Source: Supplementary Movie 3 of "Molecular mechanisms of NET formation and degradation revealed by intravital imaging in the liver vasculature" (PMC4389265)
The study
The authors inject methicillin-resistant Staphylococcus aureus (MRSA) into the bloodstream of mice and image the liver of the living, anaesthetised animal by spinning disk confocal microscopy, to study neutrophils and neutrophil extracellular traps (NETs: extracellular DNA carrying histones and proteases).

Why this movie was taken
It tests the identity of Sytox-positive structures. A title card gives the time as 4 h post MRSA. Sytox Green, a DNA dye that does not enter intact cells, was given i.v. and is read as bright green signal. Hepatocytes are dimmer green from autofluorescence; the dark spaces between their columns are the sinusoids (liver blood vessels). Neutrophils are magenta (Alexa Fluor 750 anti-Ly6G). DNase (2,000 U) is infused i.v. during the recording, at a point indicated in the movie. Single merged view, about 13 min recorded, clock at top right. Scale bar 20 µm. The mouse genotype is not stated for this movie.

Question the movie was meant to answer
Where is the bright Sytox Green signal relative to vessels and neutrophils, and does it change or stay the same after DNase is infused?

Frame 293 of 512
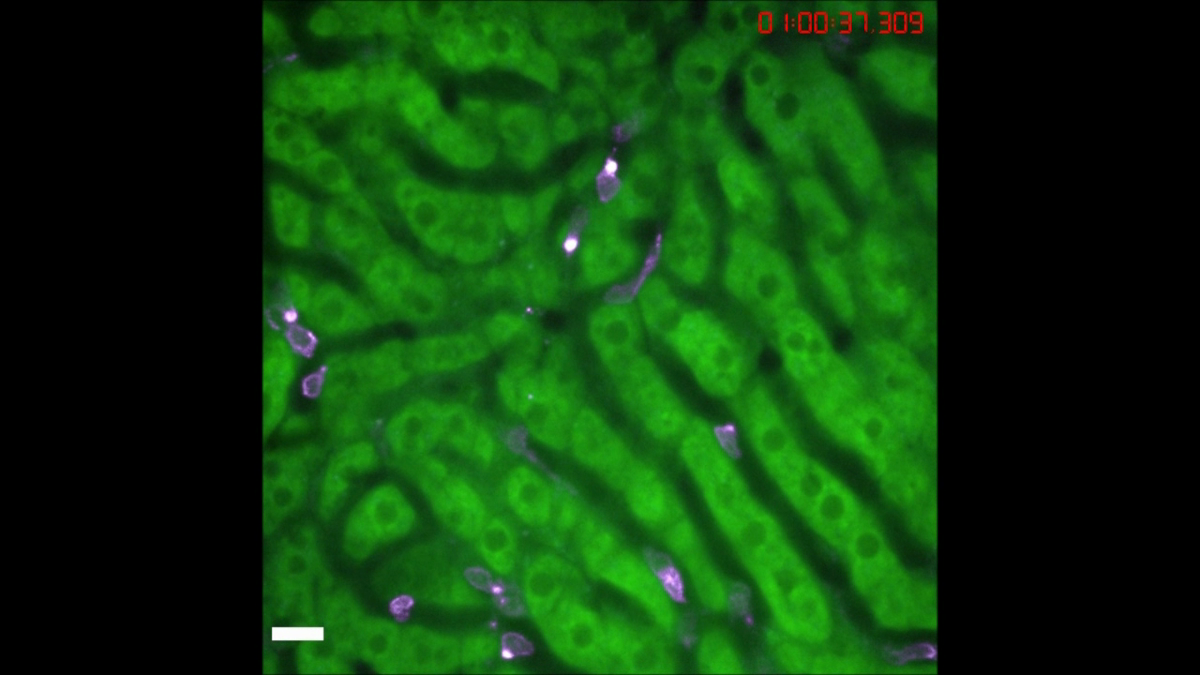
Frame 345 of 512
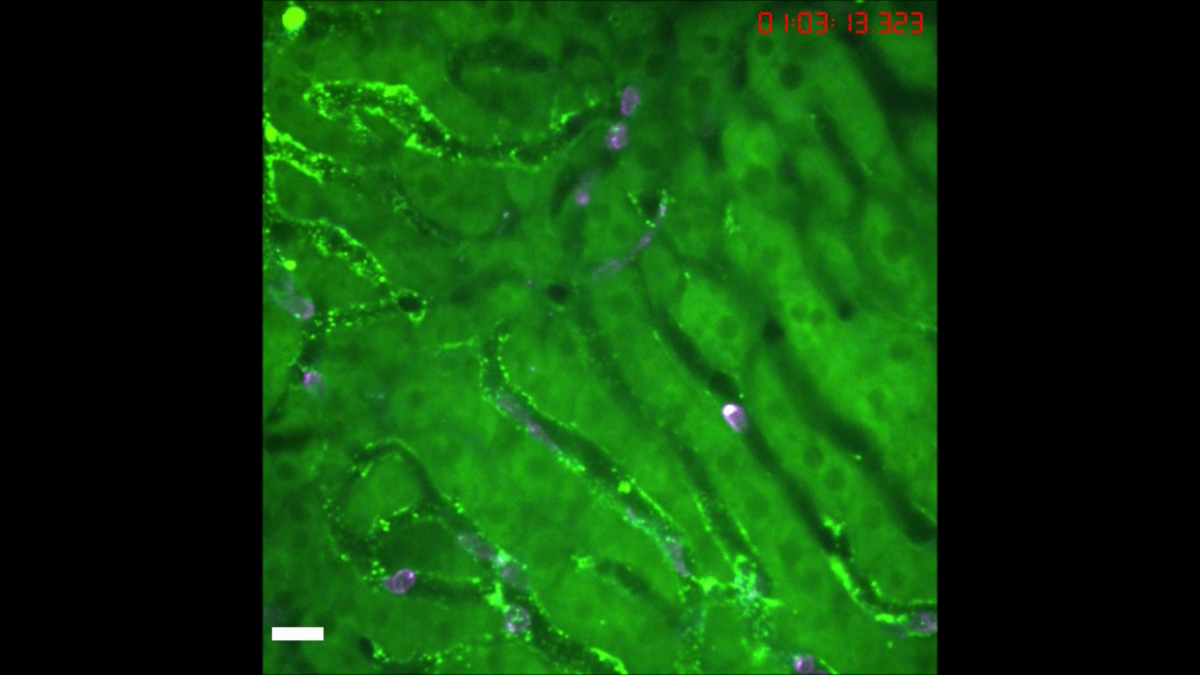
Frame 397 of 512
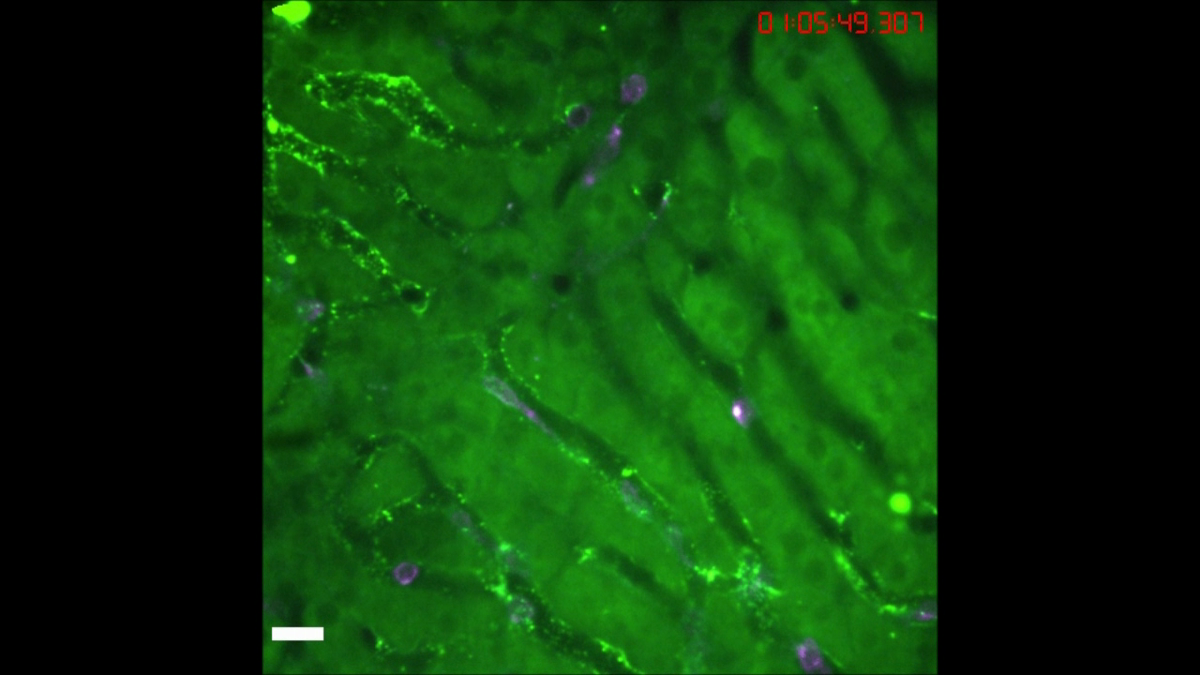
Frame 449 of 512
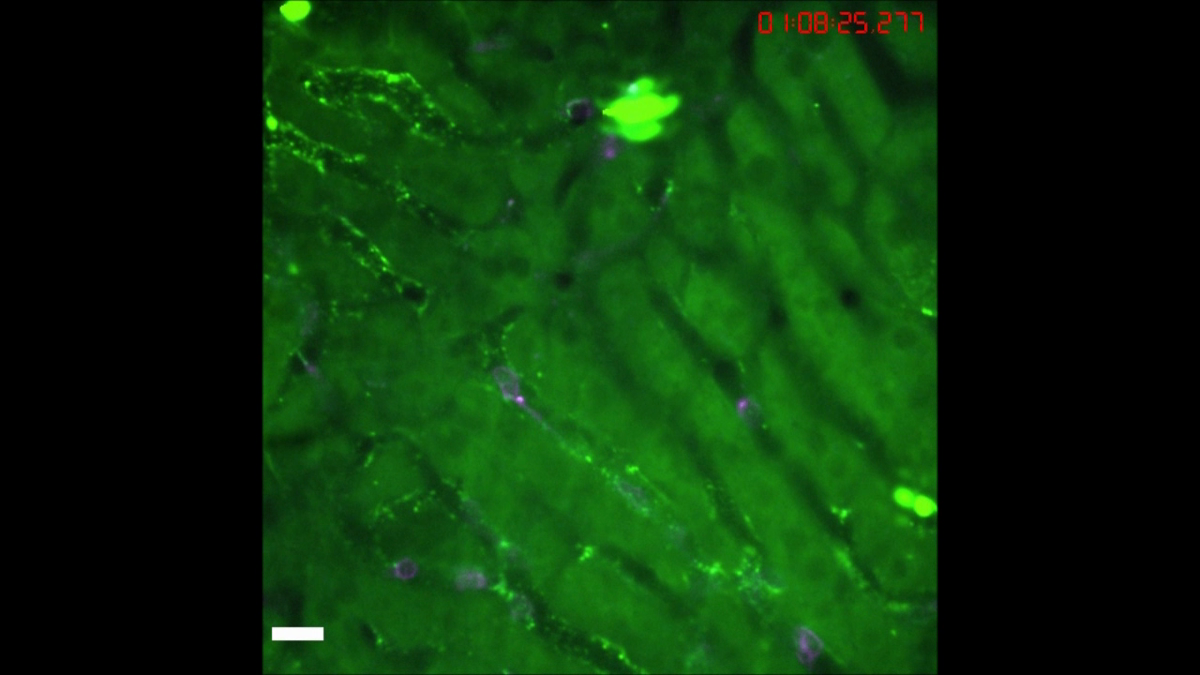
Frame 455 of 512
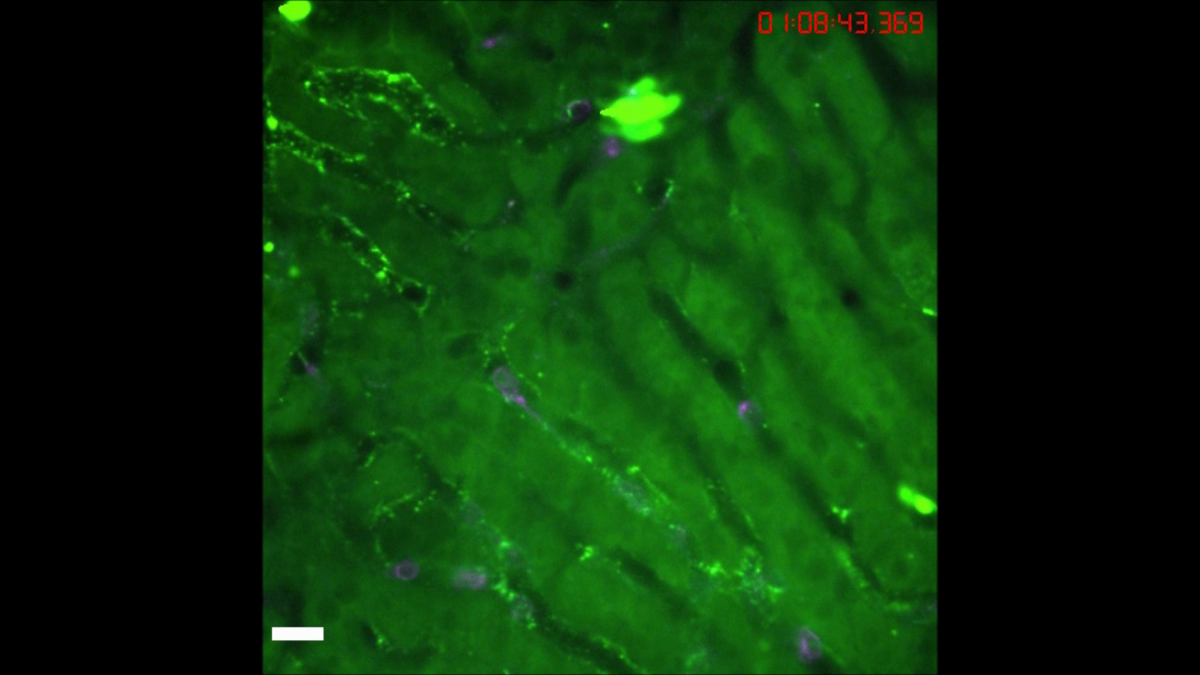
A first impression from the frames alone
A faint, granular Ly6G-positive patch sits in the densest DNA clump and remains after the DNA is gone. Before the dye arrives, a weak, poorly outlined Ly6G-positive cell is visible here. Once stained, the site becomes a star-shaped DNA clump with finely mixed Ly6G and Sytox. After the DNA is lost, a diffuse, speckled Ly6G patch remains without an evident bright pole, unlike the compact polarised neutrophils nearby. This may be the collapsed membrane of a neutrophil that released its chromatin, or an anuclear remnant. It would then be one of the few places where a source cell can be suggested. A living neutrophil spread out or lying below the focal plane would look similar.

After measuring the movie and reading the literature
Faint neutrophil patch in DNA is probably cells
A faint neutrophil-marker patch inside a clump of extracellular DNA in an infected mouse liver was proposed to be the husk of a cell that had spilled its DNA, but it began as a polarised cell and a cell-sized part moved away from it while the DNA stayed put, so ordinary overlapping neutrophils are the likelier reading, although no test in the movie shows a nucleus.

What could not be tested comes first: no nuclear dye, no z-stack, no viability label, and one site in one movie. So neither a nucleus nor its absence is shown.

In a liver four hours after bloodstream infection, the first reader saw a faint, speckled neutrophil-marker (Ly6G) patch inside a dense DNA clump, remaining when the DNA was gone, and suggested the husk of a neutrophil that had released its chromatin. The patch is real and the site is among the densest DNA deposits. The husk reading is not supported, though it is not fully excluded for the body left at the end.

The tissue drifts about 19 um, so I worked in the tissue's own frame. Before dye arrives, the Ly6G body carries a very bright pole, which lasts to about frame 400. That is a polarised cell, not a vague ghost. The fine speckle rises with Sytox and falls when DNA goes; vessel wall with DNA but no neutrophil shows the same leak into blue, although subtraction leaves some texture unexplained.

The strongest evidence is one event (1 of 1). From about frame 405 a lobe grows out of the patch and separates leftward, its centroid moving 12 um at about 4.5 um/min and its front at about 7, while the neighbouring DNA blob shifts about 1 um. The body left behind keeps its area, 225-259 um2. I infer that a second, overlapping neutrophil left.

Other measurements went against me. After the DNA vanishes (frames 455-457), the remaining body is not especially mobile: its mask overlap of 0.59 is exceeded by only 3 of 15 Ly6G objects, and its centroid moves about 3 um. Its texture changes more than the tissue's, but that measure is not specific. A focus step at DNA loss cannot be separated from the loss itself. By frames 497-511 it shows a rim and dark interior, which suits a cell but does not prove a nucleus.

Dense DNA does not identify a source cell: at frame 345, 5 of 7 real maxima have little or no Ly6G within 8 um, and no release was recorded.

The paper says neutrophils crawl in infected sinusoids and never took up Sytox, citing this movie. The figures opened (2, 3, 5, Supplementary 5) do not show Ly6G with Sytox. Motile anuclear neutrophils are described in lung (PMC13419584), so that reading stays open at about 0.12, a remnant at about 0.10. Ordinary neutrophils in wall-anchored DNA, partly out of focus, remain likeliest at about 0.72.

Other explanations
1. Immobile membrane remnant of a neutrophil that released its chromatin. For: dense DNA at the site; dim; pole lost; post-DNA overlap 0.59, higher in only 3 of 15 objects. Against: polarised before dye; lobe departure; rim with dark interior at the end; 5 of 7 real DNA maxima at frame 345 have little or no Ly6G (<=10 um2) within 8 um, so dense DNA does not mark a source cell. The final body alone could still be a remnant. About 0.10.

2. Anuclear but living neutrophil (cytoplast). For: motion and shape cannot exclude it without a nuclear dye. Against: no release seen; DNA was already there when stained; nothing links cell to DNA. About 0.12.

3. Display bleed-through or compression. Explains part of the speckle, not the patch, which precedes Sytox and outlasts it. About 0.03 for the whole patch.

4. Ly6G antibody or neutrophil vesicles on the DNA (such vesicles are reported, PMC10897202). Against: cell-sized, present before dye and after DNA loss. About 0.03.

Focus change is a contributor, not a separate rival: it could fade the pole and alter the shape, and is not excluded.

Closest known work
Nearest opened: PMC4389265 (source; passages and figures). Same movie; states Sytox-negative neutrophils, crawling and DNase removal. Left over: only the description of this one site, with no new biology shown.

PMC10897202 (opened by passages): Ly6G and Sytox intravital imaging of endotoxaemic liver; crawling polarised neutrophils and Ly6G+ vesicles on NETs. Same tissue and stains; different stimulus, vesicles rather than whole cells.

PMC7015184 (review, opened by passages): NET-releasing neutrophils reported to stay active in vivo.

PMC13419584 (preprint, opened; only the abstract opening and references seen): motile anuclear neutrophils in lung, with nuclear readout that is missing here.

PMC13105093 (preprint): search abstract only.

PMC4529131 (Yipp 2012): tried, not in the open collection; a lead only.

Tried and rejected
- Post-DNA mask overlap and texture loss as proof of a living cell: withdrawn; against 15 objects the patch is among the more stable, and the texture measure also drops for edge/scale-bar objects.
- Raw-frame comparison: rejected because of about 19 um drift.
- Whole patch as bleed-through: rejected; kept as part of the speckle.
- Dense DNA as marker of a source cell: 2 of 7 real maxima at frame 345 have over 100 um2 Ly6G; the maximum at (634,40), at the scale bar, is excluded by position.
- DNA-mask overlap as a static control: unusable, masks shrink with fading Sytox; DNA blob centroid used instead.
- Focus test: run, inconclusive at DNA loss.

